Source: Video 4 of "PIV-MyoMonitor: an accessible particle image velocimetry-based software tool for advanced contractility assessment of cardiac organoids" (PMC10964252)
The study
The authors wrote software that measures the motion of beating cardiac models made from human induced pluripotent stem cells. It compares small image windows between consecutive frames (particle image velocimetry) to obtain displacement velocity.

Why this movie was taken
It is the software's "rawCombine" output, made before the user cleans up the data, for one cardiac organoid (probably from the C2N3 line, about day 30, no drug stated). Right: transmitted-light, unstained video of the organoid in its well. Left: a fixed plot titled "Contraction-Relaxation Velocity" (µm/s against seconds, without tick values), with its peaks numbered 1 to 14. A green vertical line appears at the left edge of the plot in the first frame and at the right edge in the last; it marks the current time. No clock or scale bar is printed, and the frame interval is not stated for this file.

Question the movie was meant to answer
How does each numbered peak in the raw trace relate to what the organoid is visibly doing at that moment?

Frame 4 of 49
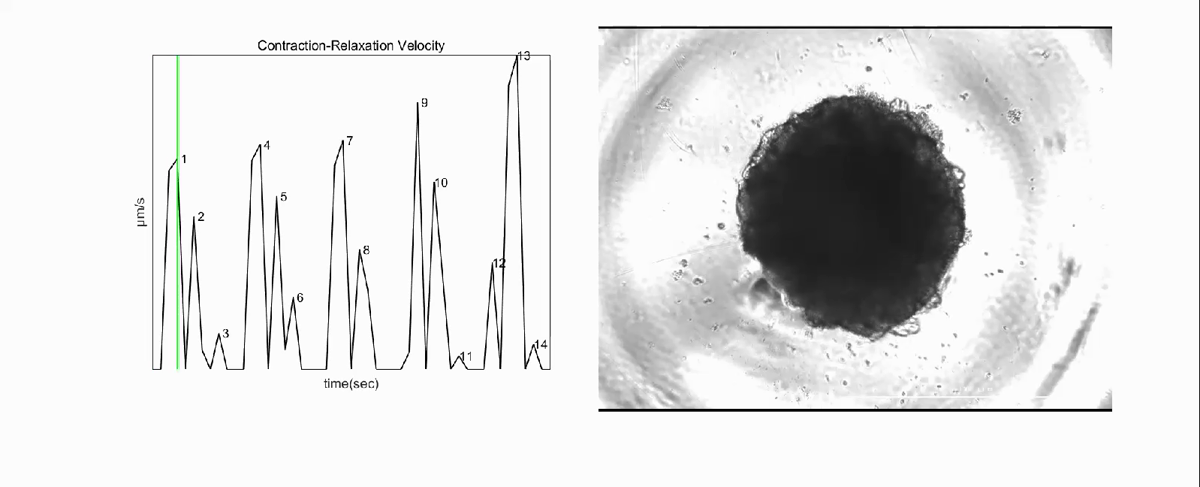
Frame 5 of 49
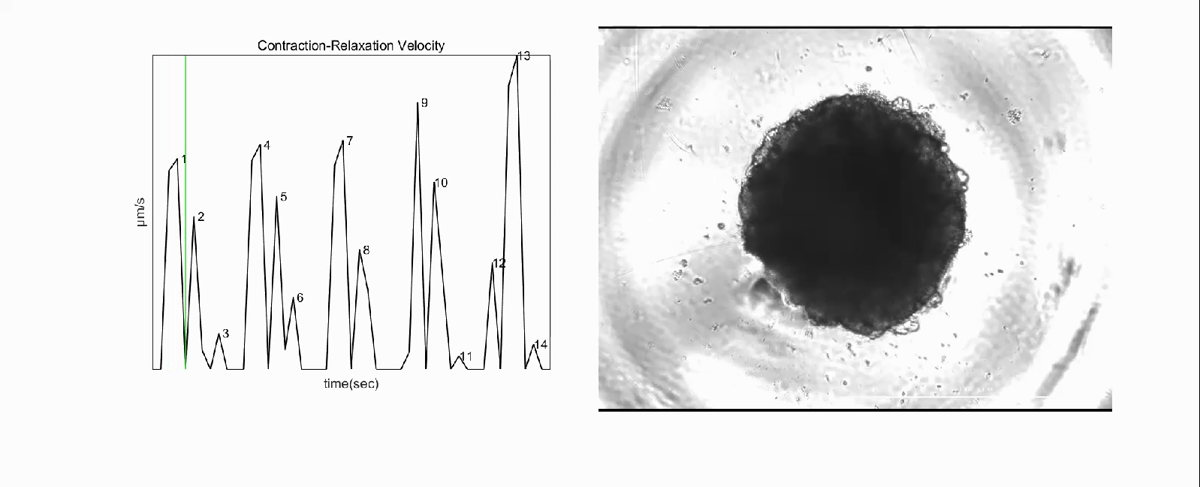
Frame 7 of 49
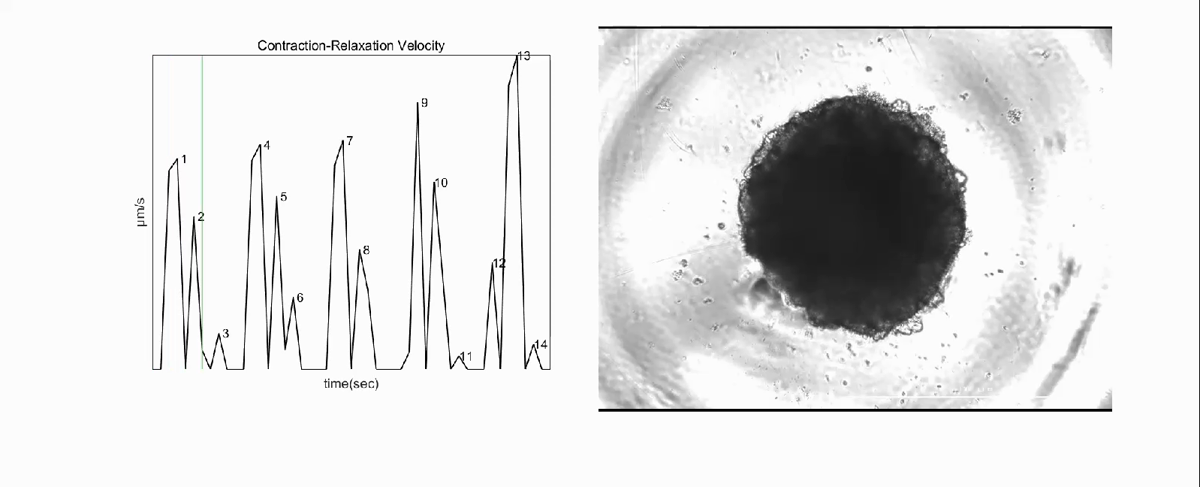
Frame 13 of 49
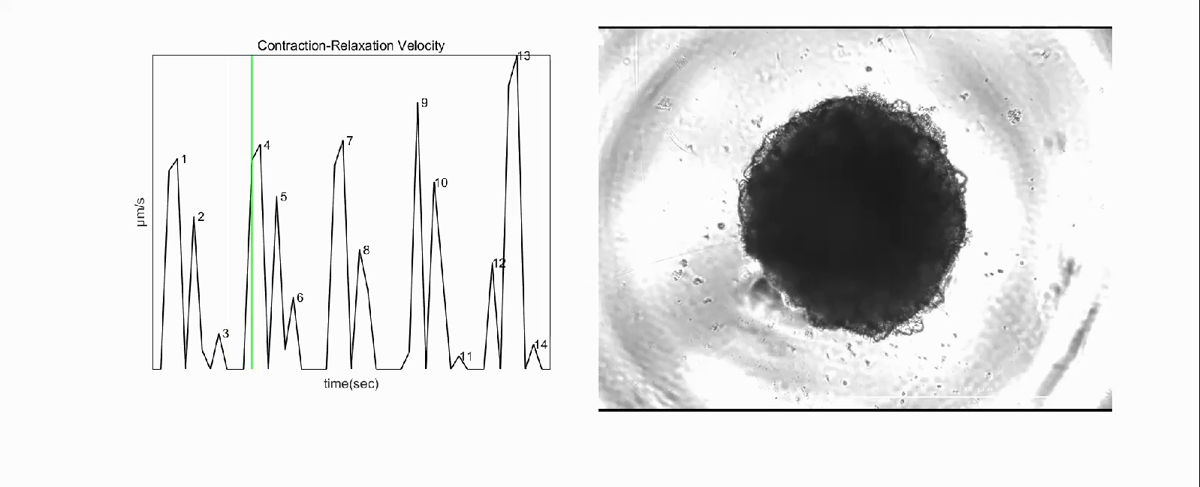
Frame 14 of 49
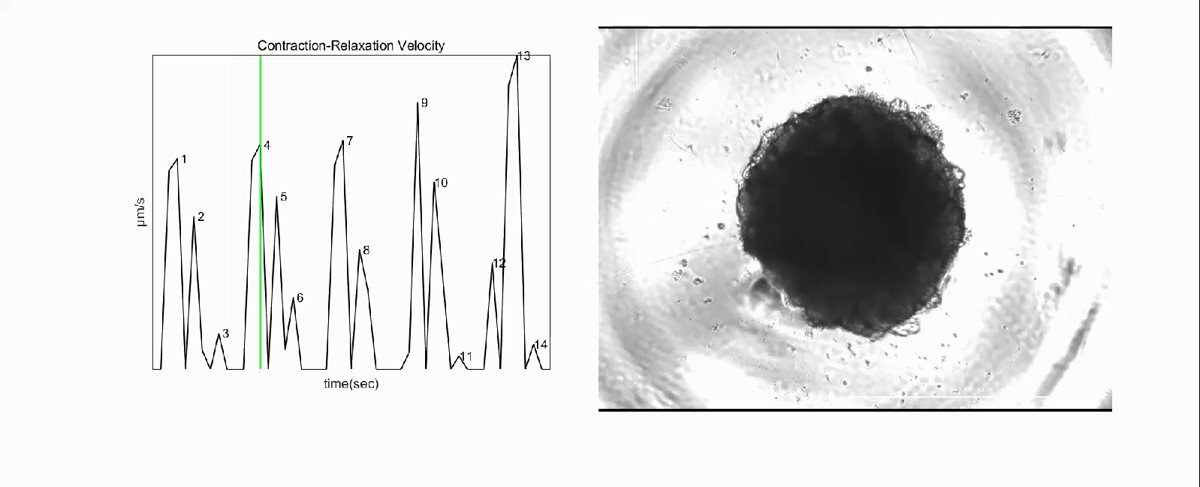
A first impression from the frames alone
Each beat follows a loop: out through a tuck and a swing, back by a different path. Seen: in beats one to three and five, the upper-right margin first tucks in while the rim shifts leftward (steps ending 4, 14, 24, 43). It then moves outward past its resting position while the lower rim moves further inward (5, 15, 25, 45), and returns without passing back through the tuck (7, 17, 27, 46). A single synchronous shortening and relengthening would retrace its path. Inference: one region may activate or shorten before another, or shortening may be followed by elastic recoil or twist. The order repeats too well to be random, and the background does not describe it. Only about three true images sample each beat, so the loop's shape is coarse.

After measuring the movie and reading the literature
Each organoid beat follows a loop
In all nine complete beats that could be followed in one lab-grown heart organoid, the outline went out along one path and came back along another, probably because its upper-right edge shortens before its lower-left edge.

A heart organoid beating in synchrony should shorten and lengthen along one path. This one does not, in 5 of 5 beats here and 9 of 9 in Video8, a longer export of the same organoid that most likely contains the same five. What causes it is untested: there is no calcium, voltage or pacing, and only two to four moving images per beat, because one frame in three is a duplicate.

Seen: each well-sampled beat visits two shapes. In the first, the upper-right margin is tucked in and the rim shifts left (frames 4, 14, 24, 43). In the second that margin lies beyond its resting position and the lower rim is further in (5, 15, 25, 45). The two are only weakly alike (cosine 0.25-0.38), yet each repeats almost perfectly in the first three beats (0.99-1.00). Beat four, left out by the first reader, follows the same loop at other phases. Eighteen of 24 rim points keep one sense throughout; six do not.

Is it a ball rocking in its well? Partly: rigid motion accounts for 69% of the first shape and 53% of the second. With in-plane rigid motion removed, the remaining 40% of the motion still loops in one sense, though barely in one Video8 beat. Rim strain suggests why. In the two beats that caught the earliest phase, only the upper-right arc is clearly short; in the two that caught the latest, the lower-left and lower arcs are still short. Against a clean hand-over, the lower arc is already shortening at the first shape, and strain error at large displacement is about 2%, as large as some effects. The upper right being stretched beyond rest is thus suggestive only. I give sequential shortening about 60%.

Loops also occur in three other organoids: Video14 (5 of 5 beats), densely sampled Video15 (3 of 3, but a small second mode) and, weakly, Video1 (3 of 3). Regional order was not tested there, and no loop-free control was found.

The source paper plots mean speed only and calls another organoid relatively synchronized, while describing propagation in engineered heart tissue. The nearest known result, PMC5618030, already shows beats crossing an organoid from end to end by moving pixels; monolayers with different contraction and relaxation patterns (PMC7511828) and electrical direction maps (PMC11838751) are also in print. What is left as new is the tracked, non-retracing path in this organoid: a new case of a known kind.

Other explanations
1. Rocking or rolling of a synchronously contracting body in the V-bottom well. For: translation plus rotation explains 69% of state A and 53% of B, and 75-83% in several Video14 frames. Against: after removing in-plane rigid motion, 40% of motion energy remains and loops in one sense in 5/5 beats (9/9 in Video8, though one beat is nearly zero at 0.02); early shortening is local; Video15 is about 5% rigid and still loops in 3/3. Tilt out of plane was not testable and could imitate strain. About 20% as main cause.

2. Synchronous activation with unequal local twitch length, relaxation or elastic recoil. For: upper right appears to overshoot rest length; slow lag. Against: earliest shortening is local in 2 of 2 beats. About 17% as main cause; may coexist.

3. Sampling, compression or duplicate-frame artefact. Duplicates are real but cannot make two repeated states with cosine 0.99-1.00. Video8 agrees, though as a re-export it is not an independent recording. Densely sampled Video15 gives open loops (PC2 about +0.35 out, -0.3 back). Less than 3% for the loop; higher for the strain order, which rests on few frames.

4. Stage motion or drift. Debris stays put while the organoid moves; numerical background control was noisy. Less than 2%.

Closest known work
Nearest: PMC5618030 (passages opened). Human cardiac organoids; moving-pixel images mark where a beat starts, its propagation across the organoid and its end at the opposite side. Same: a one-end-to-other mechanical sequence in an organoid, which is the core of the explanation here. Left as new: tracked rim points showing that out and return paths differ with a fixed sense, and local rim strain, in one organoid.

PMC7511828 (passages opened): iPSC cardiomyocyte monolayers; contraction and relaxation differ in place and order, passive stretch suggested. Different: flat attached sheet.

PMC11838751 (passages opened): electrode and calcium maps of directional activation in organoids, mean 5.1 cm/s. Electrical, not mechanical.

PMC5387404 (abstract only): contraction trajectory of a marker on the in situ heart.

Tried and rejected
First tracking script gave no output; replaced. Affine fits barely beat rigid fits (0.73 v 0.69; 0.63 v 0.53): no single uniform strain fits. Uniform shrinkage not found. Video5 unsuitable because of arrows. Phase folding in seconds not attempted, as duplicates make acquisition times uncertain; order taken from position on the loop. Video8 arcs using the patch at 72 deg (apparent -7.8% and +4.1%; the patch reads 0.0 px in frame 3) and isolated values near 258-288 deg were treated as tracking errors and not used. Loop sense is not uniform round the rim in other organoids: 29 of 36 points are consistent in Video14 (7 counter-clockwise), 32 of 36 in Video15 (23 counter-clockwise), 22 of 36 in Video1 (17 counter-clockwise), so no common handedness is claimed.

